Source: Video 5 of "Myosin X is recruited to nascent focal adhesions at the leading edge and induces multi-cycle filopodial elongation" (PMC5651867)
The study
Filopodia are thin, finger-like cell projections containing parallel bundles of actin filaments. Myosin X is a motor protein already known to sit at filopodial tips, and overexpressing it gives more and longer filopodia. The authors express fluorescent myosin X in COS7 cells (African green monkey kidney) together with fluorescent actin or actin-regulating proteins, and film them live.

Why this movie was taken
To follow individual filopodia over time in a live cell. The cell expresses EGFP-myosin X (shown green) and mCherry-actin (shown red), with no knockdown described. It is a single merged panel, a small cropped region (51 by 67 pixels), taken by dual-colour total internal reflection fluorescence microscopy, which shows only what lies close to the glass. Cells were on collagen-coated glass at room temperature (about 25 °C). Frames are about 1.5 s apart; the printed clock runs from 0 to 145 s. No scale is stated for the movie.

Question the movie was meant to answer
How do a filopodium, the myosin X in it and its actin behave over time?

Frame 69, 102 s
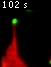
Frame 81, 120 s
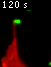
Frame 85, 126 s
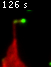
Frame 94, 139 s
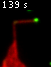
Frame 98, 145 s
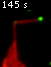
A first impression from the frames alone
A long-paused filopodium restarts growth almost at right angles to its intact shaft. Seen: the myosin X cluster tilts and then leaves the shaft end sideways. Actin turns the corner with it, the old shaft keeps its length, and the new segment extends in a nearly straight line to the end of the movie. Known: a crosslinked parallel actin bundle is stiff, so a sharp stable corner is not expected from passive bending. Inference: either a few filament ends at the tip were reoriented and elongated, or new filaments were nucleated there. A third possibility is that the tip met an obstacle or collagen fibril, which would explain the pause, and then grew along it. The background treats tip myosin X as promoting straight elongation and does not predict a redirected restart.

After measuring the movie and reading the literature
Paused filopodium restarts growth with a sharp turn
A thin cell projection stops, slips back slightly, and then grows again from its tip at about 80 degrees to its first course; this is the one event the source paper chose this movie to show, within a set of 85 that it measured.

The first reader saw a filopodium stop, stay still for over a minute, and then grow again almost at right angles to its own shaft. In this one filopodium, that is what the pixels show. The tip, marked by a bright myosin X spot, advances at about 0.8 px/s, comes almost to rest, slips back by about 1.7 px between frames 50 and 58, and rests again. From about frame 74 it creeps to the right. At frames 75 to 79 the actin already makes a small hook. The tip then moves off at 0.93 px/s, close to its first speed, and adds about 26 px in a nearly straight line. The two parts meet at 77 to 82 degrees.

Two simple explanations fail. If the old shaft had merely bent, it would have lost the length that the new part gained; it lost about 1 px. If another filopodium had crossed the tip, some of it should have been visible before; instead the new part grows from nothing at the old tip.

So new growth from a stationary corner is seen, once. What turned it is untested. No adhesion protein, actin nucleator or matrix is labelled. Some measurements go against the favoured cause: the elbow has no extra actin, and bends in the integrin and Arp2/3 movies show no clear local peak of either protein. The slip before the turn speaks against a simple wall at the corner, though the actin end shows that slip less clearly.

None of the five other movies repeats the full sequence. Some filopodia curve while still growing, and others pause without restarting before the movie ends. The paper's figures do repeat it.

The paper reports the event fully. Figure 5A is this movie, and Figure 5B shows the corner. The text describes the slowing, the retraction, the second extension and the sharp change of direction. The authors measured 85 filopodia: they turned to both sides over a wide range, most often near zero, so a turn near 80 degrees is at the edge of their range. They show vinculin, Arp2/3 and integrin-beta1 at bends, and propose that a nascent adhesion at the tip starts the second extension, while saying that branched actin needs further study. Knockdown of these proteins gave shorter filopodia. The first reader's idea of new filaments at the tip is therefore the authors' own suggestion. Filopodia bent by more than 45 degrees, and bends carrying Arp2/3 and vinculin, were already mentioned in 2008.

The observation is real, but it is the stated result of this movie, and nothing beyond the paper is established here.

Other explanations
1. Simple bending or buckling of the old shaft: against it, shaft loss is about 1 px and gain about 26 px. Less than 3%.
2. A separate filopodium crossing the tip: against it, the hook grows out of the shaft tip from zero length with no incoming structure in the plane seen. Less than 3%; one lying above the TIRF layer is not tested.
3. Contact guidance by an obstacle or collagen fibril: for, it could explain the pause and the straight new course on a collagen-coated dish. Against, the tip first reached about 1.7 px beyond the later corner and slipped back before turning, so a simple wall at the corner fits less well; the actin end shows the slip less clearly. The matrix is not imaged. About 20%, compatible with adhesion.
4. Existing filament ends bent round and elongated, without nucleation: the lack of an actin excess at the elbow fits, but filaments are not resolved. About 45% as the alternative to nucleation.
5. Twist-driven coiling as in PMC8960877: a fixed elbow with an added straight segment does not resemble it. About 5%.

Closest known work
PMC5651867 (opened, source): the same event in the same movie, with angle statistics. Nothing is left as new except my pixel measurements.
PMC2639383 (opened, passages): 2008 study of Arp2/3 in filopodia of spreading fibroblasts. It defines 'angled filopodia' with a bend over 45 degrees at one point and mentions Arp2/3 with vinculin at bends (unpublished data); the passages read do not follow a pause and restart.
PMC8960877 (opened, passages): bending, buckling and coiling by twist of the shaft; a different mechanism and shape.
PMC10790087 (opened, passages): cites the source and a 2010 paper on multiple elongation by myosin X; no matching event in the passages found. The 2010 paper was not found in the open collection.
PMC6689027 (abstract only): pulling the tips of myosin X filopodia gives sustained growth; force, not turns.

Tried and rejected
Rejected: shaft shortening or bending, a crossing filopodium, spliced or repeated frames. Tried to separate nucleation from redirected filaments by actin per unit length: values overlap, and display scaling and TIRF depth make them unsafe. A mean from a check with unequal band widths had suggested a brighter new segment; dropped. Tried to confirm the slip-back with independent marks: the small top streak was too faint, and the spot at the right edge moves by itself, so drift is not fully excluded for the 1.7 px. The integrin and Arp2/3 movies gave no peak at bends. No micrometre speeds are given because no pixel size was found in the passages read.

